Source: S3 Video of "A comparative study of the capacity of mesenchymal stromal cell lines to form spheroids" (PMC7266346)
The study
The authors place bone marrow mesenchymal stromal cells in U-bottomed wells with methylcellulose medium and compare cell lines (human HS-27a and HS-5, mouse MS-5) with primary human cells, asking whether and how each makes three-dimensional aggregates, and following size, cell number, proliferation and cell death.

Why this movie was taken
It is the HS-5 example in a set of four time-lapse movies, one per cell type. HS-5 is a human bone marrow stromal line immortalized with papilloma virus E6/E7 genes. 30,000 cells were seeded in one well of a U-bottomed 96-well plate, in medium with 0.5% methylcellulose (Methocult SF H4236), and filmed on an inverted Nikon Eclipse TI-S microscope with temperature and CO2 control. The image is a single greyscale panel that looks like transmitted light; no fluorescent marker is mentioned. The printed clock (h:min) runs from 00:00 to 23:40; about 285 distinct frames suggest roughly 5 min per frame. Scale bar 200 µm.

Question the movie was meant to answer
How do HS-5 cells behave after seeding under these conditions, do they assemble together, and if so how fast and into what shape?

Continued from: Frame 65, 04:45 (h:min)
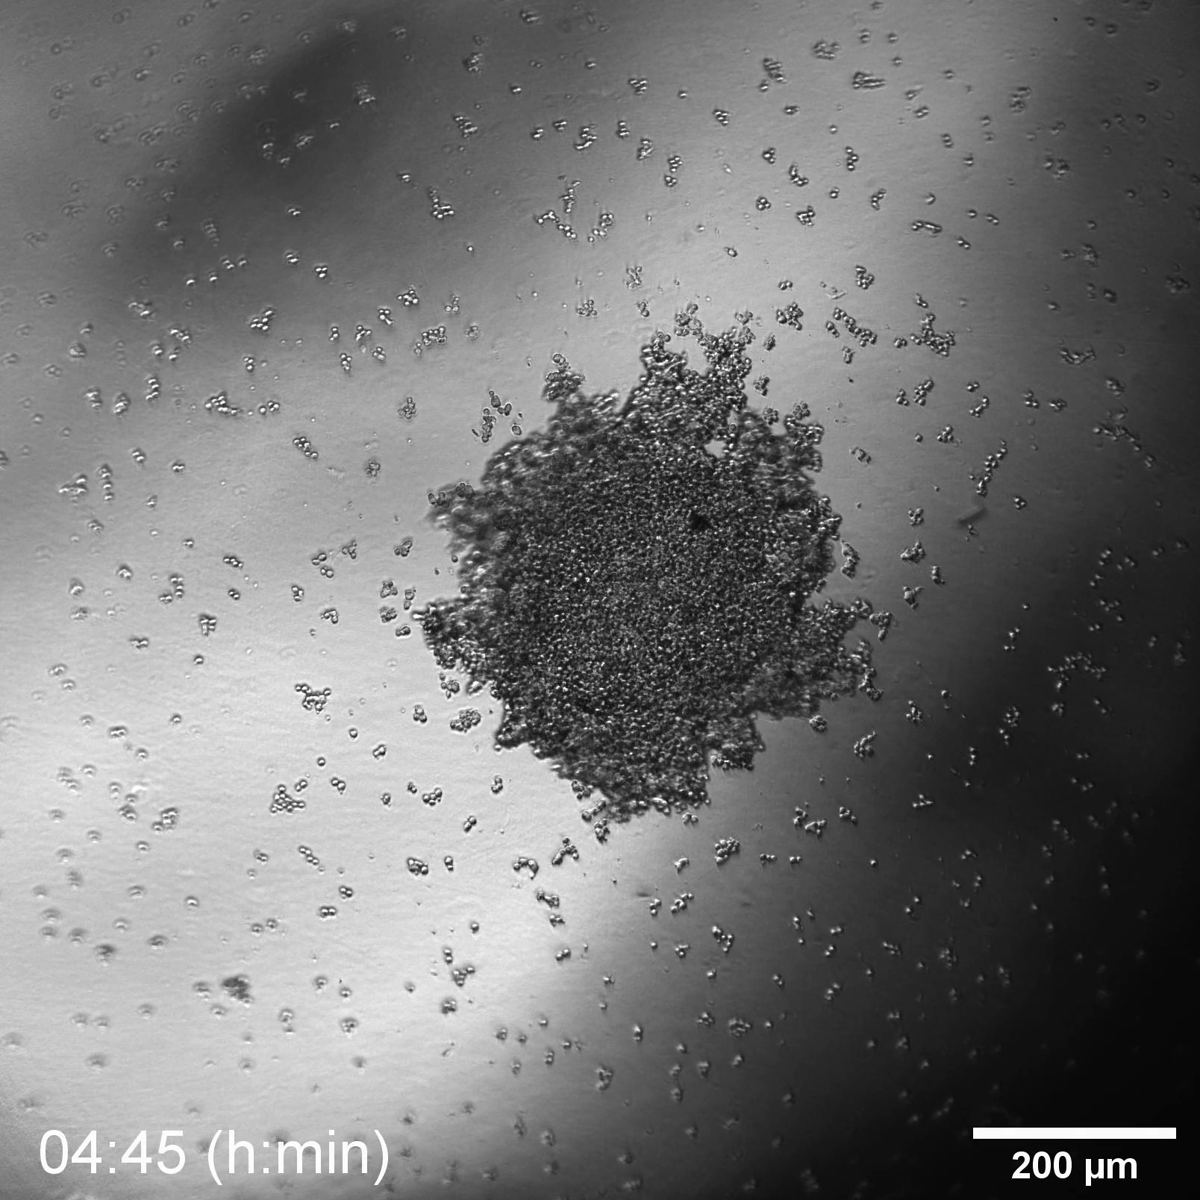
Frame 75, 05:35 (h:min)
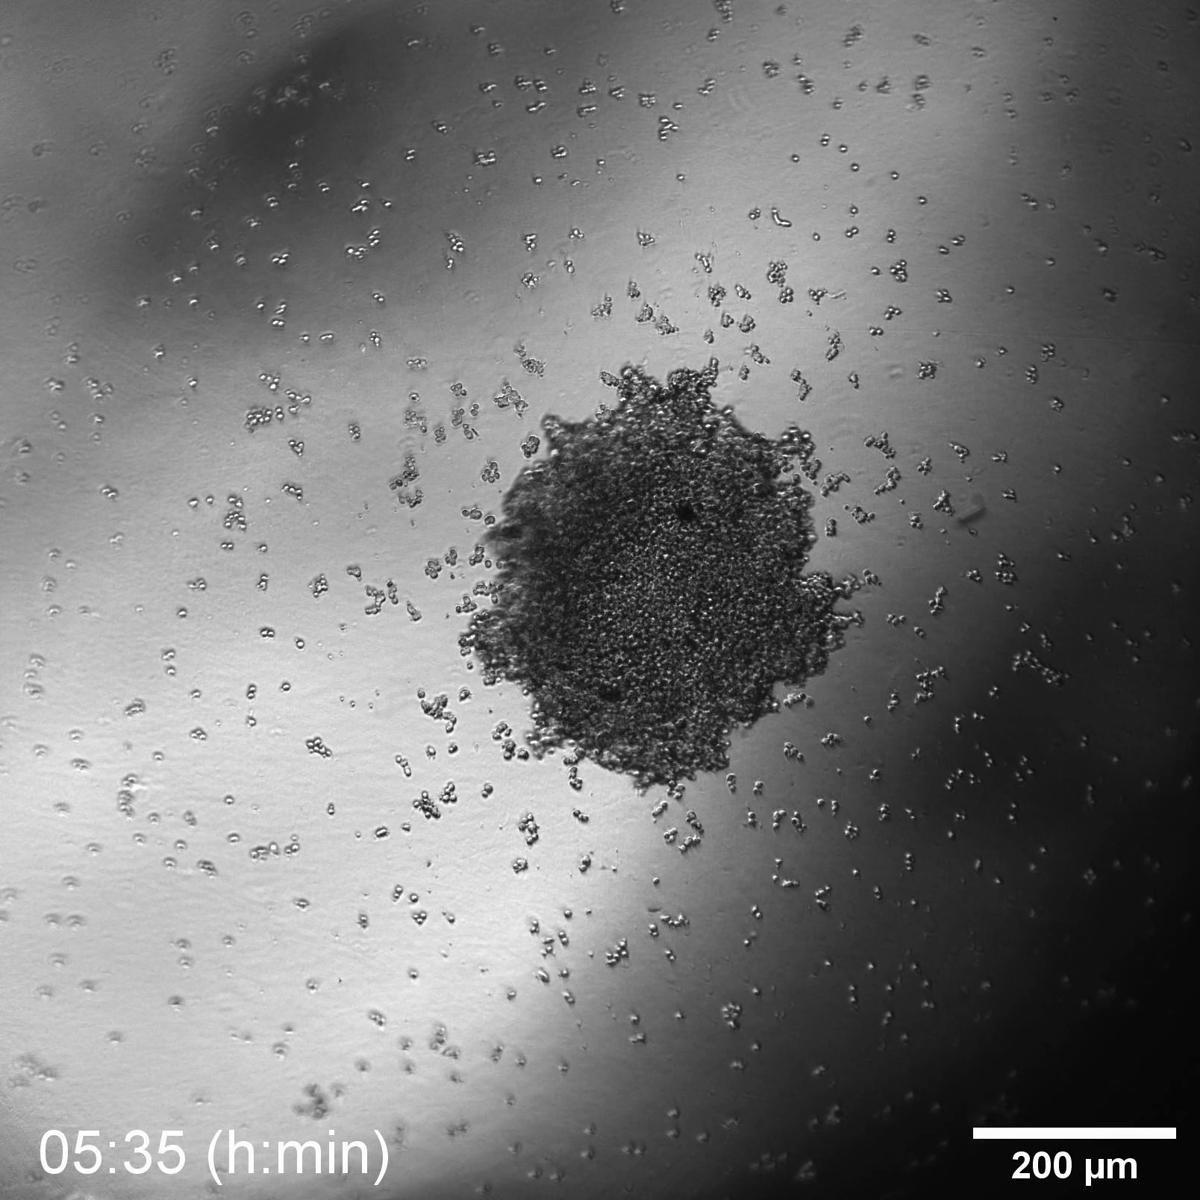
HS-5 cells are drawing the whole rim inward, and the lagging upper edge has now joined. Including its arms, the raft shrinks from about 470 to 400 µm across, while its branched upper lobe shortens by about 30 µm and narrows. The last large pore, beneath that lobe, narrows and closes by about 05:20, so cells there have been pulled or pushed together. Losing margin without visibly shedding cells implies thickening, which fits the broadening dark, dense band along the upper left flank. Free groups resting on the floor right beside that band stay sharp while its own cells stay blurred, so the edge is probably piled or folded above the floor, not merely out of focus.

The two embedded clumps are both distinct again, about 190 µm apart versus 245 µm at 03:40, so the interior shrinks too, but proportionally less than the rim. Adhesion plus actomyosin tension would round a cohesive mass this way, though gravity may still help; cells remain round and individually outlined. The outline is more compact but still ragged.

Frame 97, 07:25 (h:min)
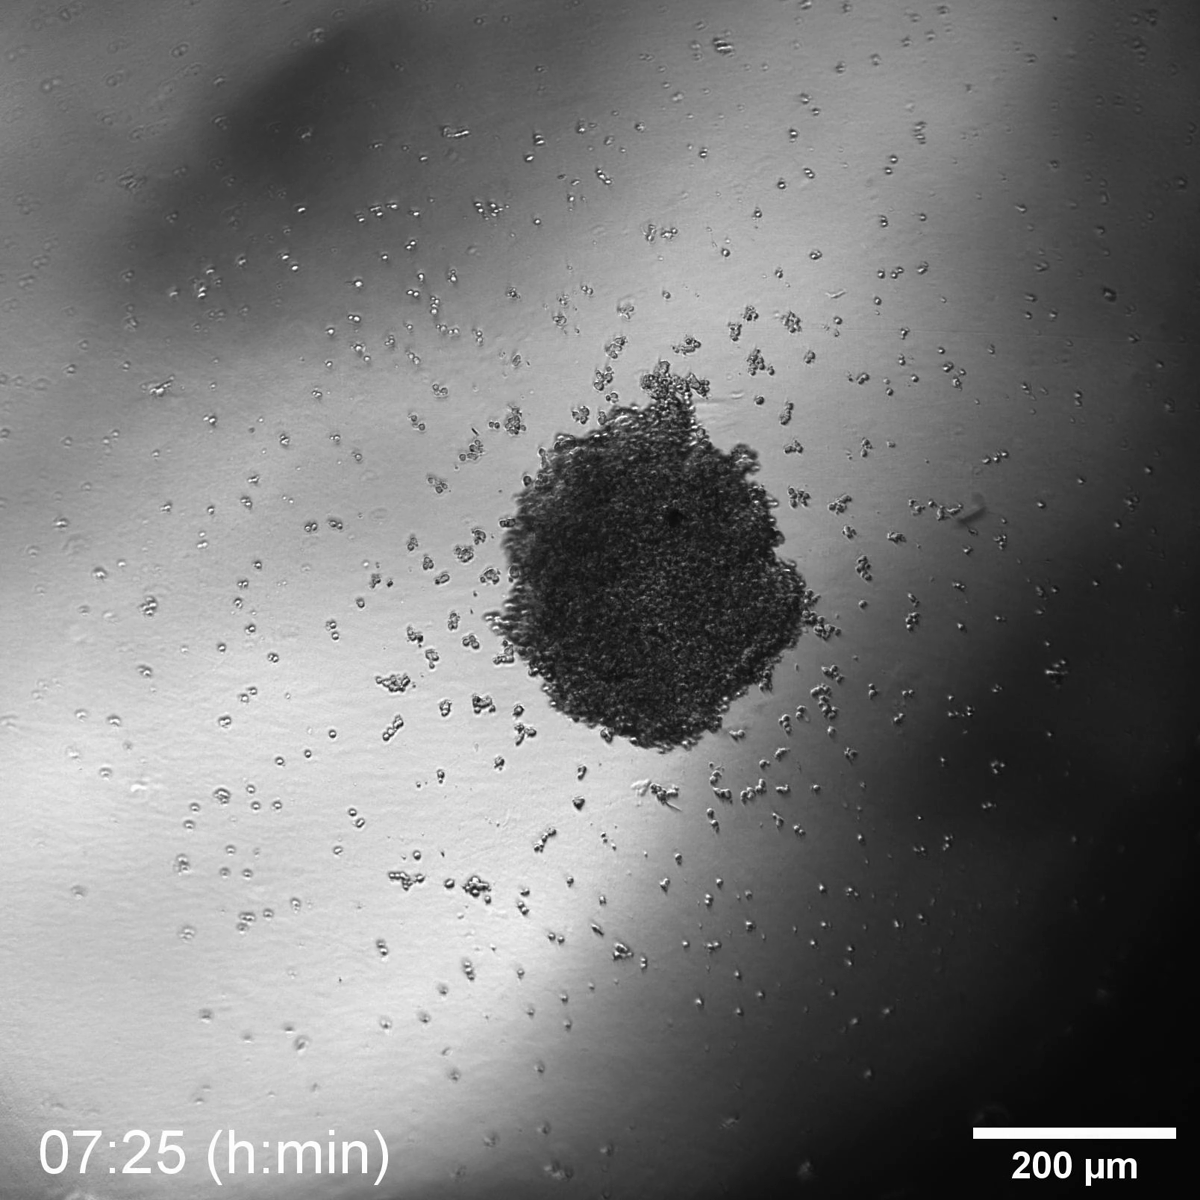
HS-5 cells are now turning the ragged raft into a thicker, rounder aggregate, and the outline smooths for the first time. The mass narrows from roughly 400 to 310 µm, more slowly than before. Branched arms on the lower and right margins shorten and merge, although the edge remains bumpy. Gravity alone should not even out a margin this way, so adhesion plus actomyosin tension becomes more likely, though neither is visible directly.

The dense zone spreads from the left flank across most of the interior, leaving a lighter patch at lower right. The lower embedded clump fades from view, as expected if stacked cells cover it, while the upper one moves only about 10 µm: cells are probably piling up more than sliding inward.

The upper lobe resists. Its base narrows into a neck while its tip barely retreats, probably because arriving groups keep docking there. Nearby free cells remain mostly round, and fewer large groups are left to join.

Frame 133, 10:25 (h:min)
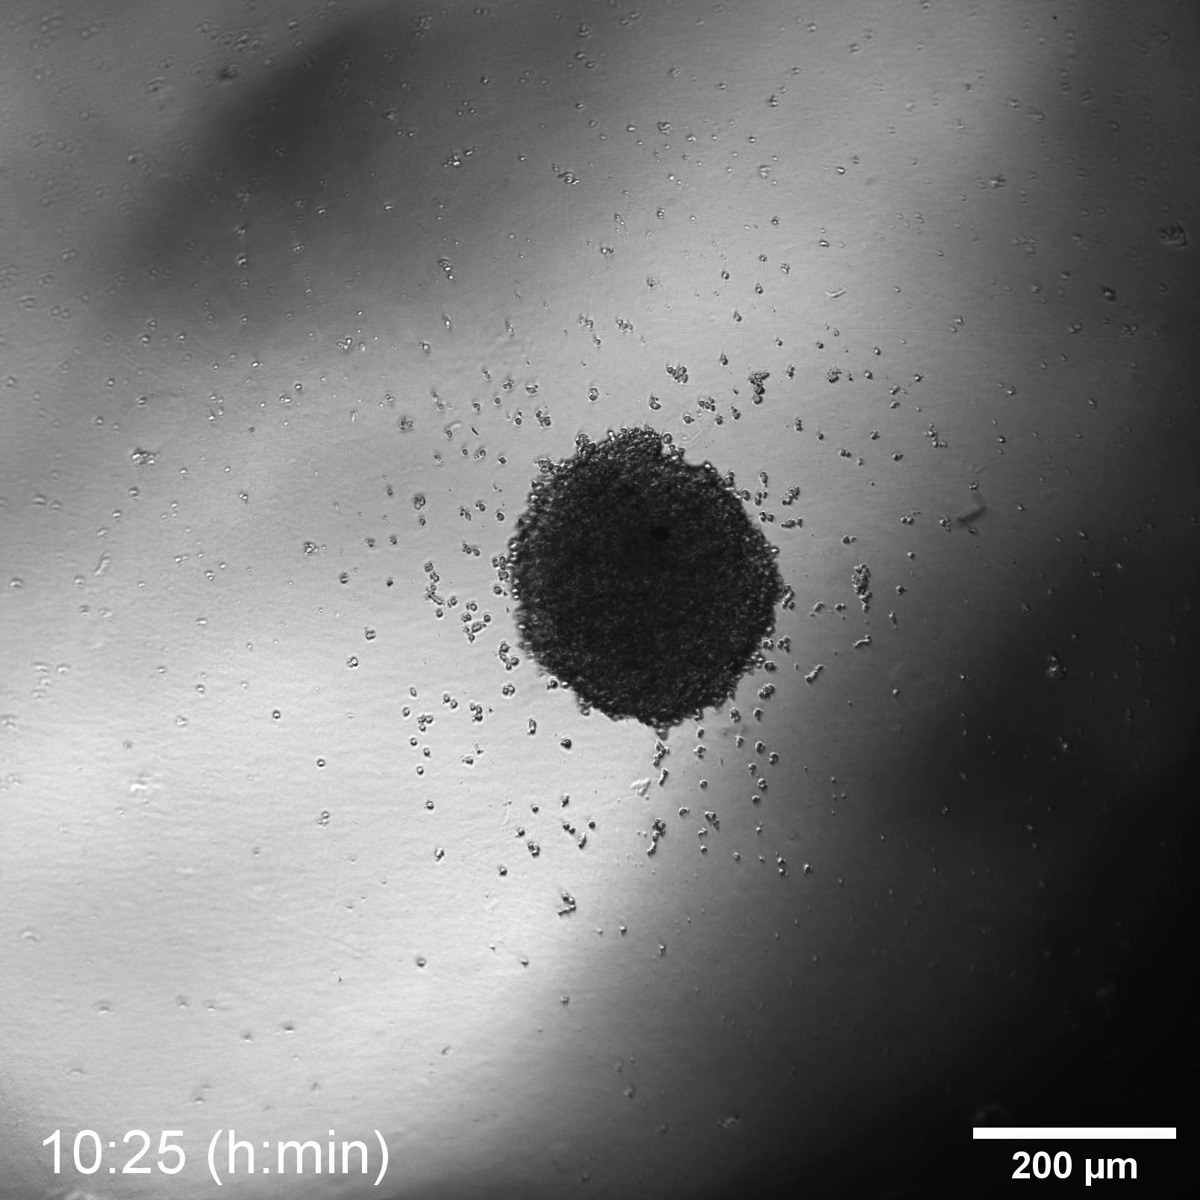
HS-5 cells are completing the change from ragged raft to compact, nearly round aggregate, because the mass now evens out its own outline. The resistant upper lobe gives way: its branched tip thins to a stalk by 07:55, shortens to a stub by 08:55, then broadens into the margin, withdrawing about 60 µm in all. Over the same hours, the notch on the right flank disappears. Retracting a projection while evening out a hollow is how a cohesive tissue with surface tension behaves, which gravity alone explains poorly. Adhesion plus cortical actomyosin probably generates that tension.

Compaction is slowing: the main body narrows from about 305 to 265 µm across, and the embedded clump moves only about 20 µm. The lighter lower-right patch darkens, so cells have probably stacked there too, though sphere and thick disc cannot be distinguished from below.

Rim cells remain round and individually outlined, so their contacts have not visibly flattened. Outlying cells thin out on the slopes, but small groups still surround the aggregate.

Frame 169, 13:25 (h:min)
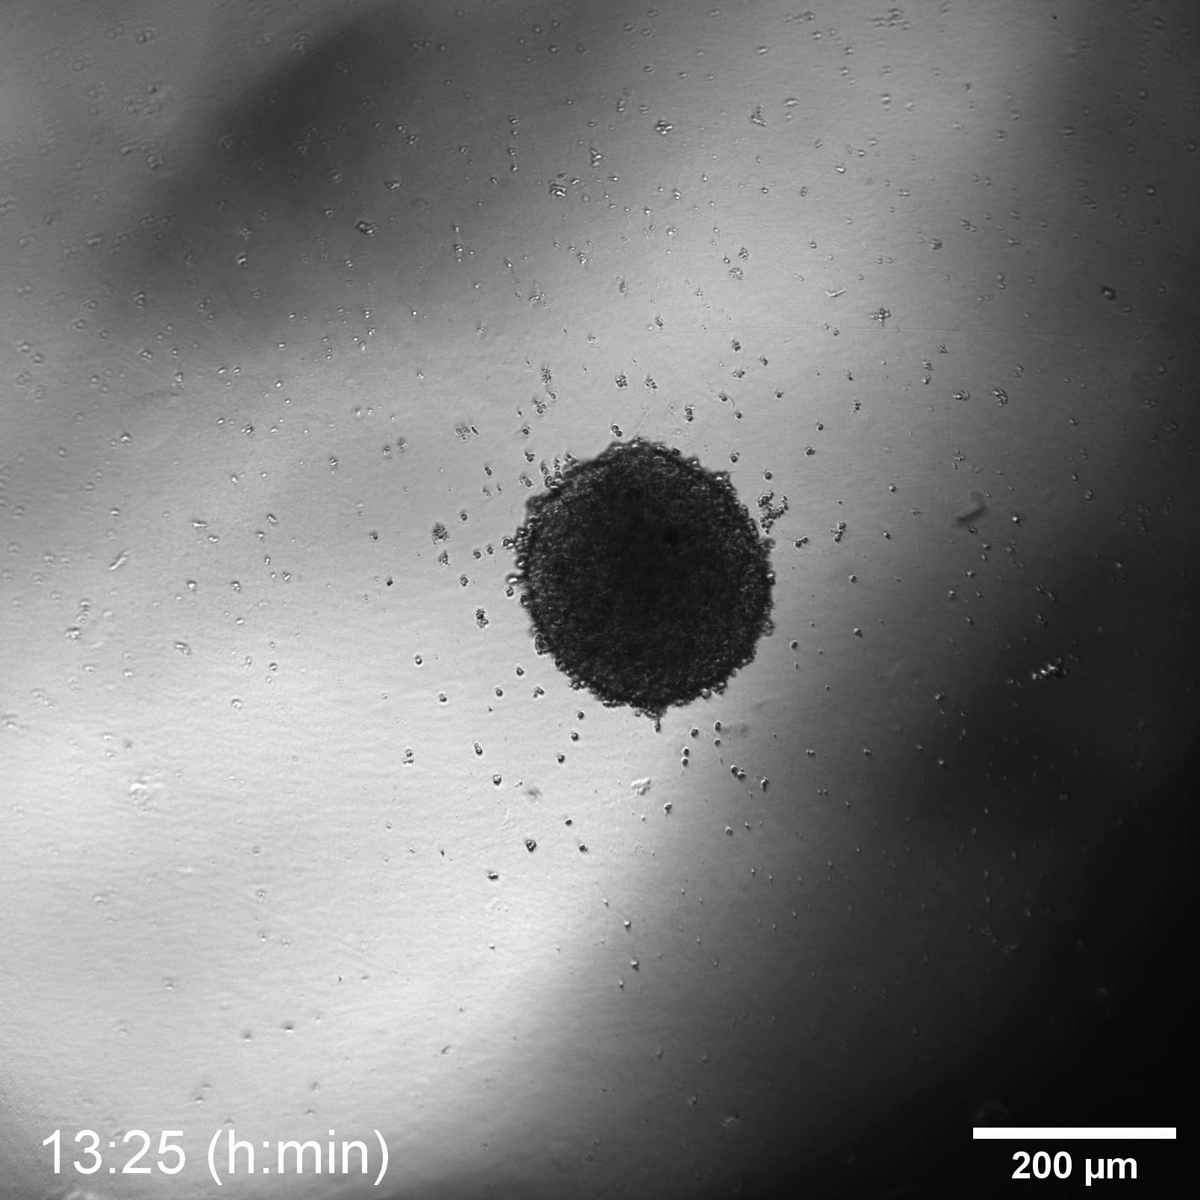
HS-5 cells now form a single compact, nearly round aggregate that tightens slowly and absorbs its last neighbours. It shrinks from about 265 by 295 µm to 250 by 270 µm while still gaining cells, so packing or thickening continues. The embedded clump shifts only about 10 µm. The remnant of the upper lobe and the shallow notch beside it even out by about 12:25, further support for tissue surface tension, probably from adhesion plus cortical actomyosin.

Small groups that touch the right and lower margins around 12:25 no longer stand out by 12:55, so the rim incorporates newcomers within about half an hour. Another cluster closes on the upper right margin at a steady 1.3 µm/min. That speed no longer excludes crawling, but the cells look round, and slow sliding on a flatter floor fits.

Free cells nearby become much sparser, so supply is nearly exhausted. Rim cells still bulge individually, so the surface has not become a smooth, flattened layer.

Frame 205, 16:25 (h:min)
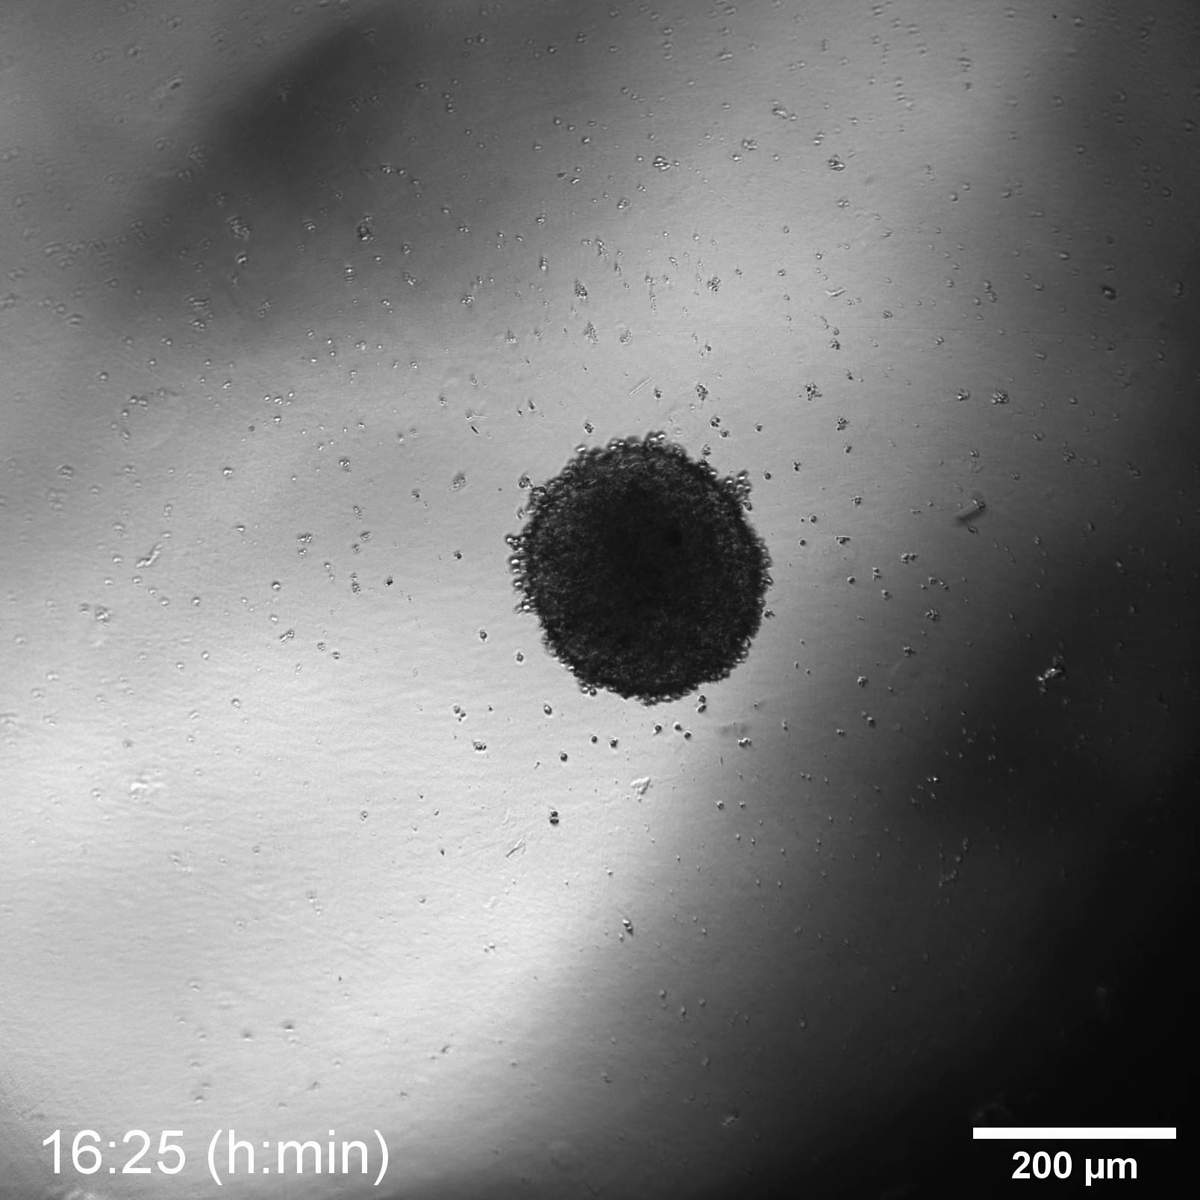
HS-5 cells have reached a near plateau: the aggregate stays about 250 µm wide and shortens only slightly, from about 270 to 265 µm, while the embedded dark clump barely moves. Cohesion, probably adhesion plus cortical tension, seems nearly balanced by resistance from the packed cells, although slow thickening would be hidden from below.

Newcomers now change mainly the rim. The upper right cluster is absorbed by 13:55, and the small lower tag withdraws. A left-hand cluster approaches at about 1 µm/min, slows to roughly 0.6 µm/min and touches by 14:55; this deceleration fits sliding onto a flattening floor. It remains partly recognisable at 15:25, so incorporation can take longer than the half hour noted earlier.

Round, bright cells bulge more clearly along the left and upper rim, and a small projection appears at upper right. They are probably weakly integrated arrivals, but rounding for division or cell death could look similar. The surface is therefore not smoothing further, and few free cells remain nearby.

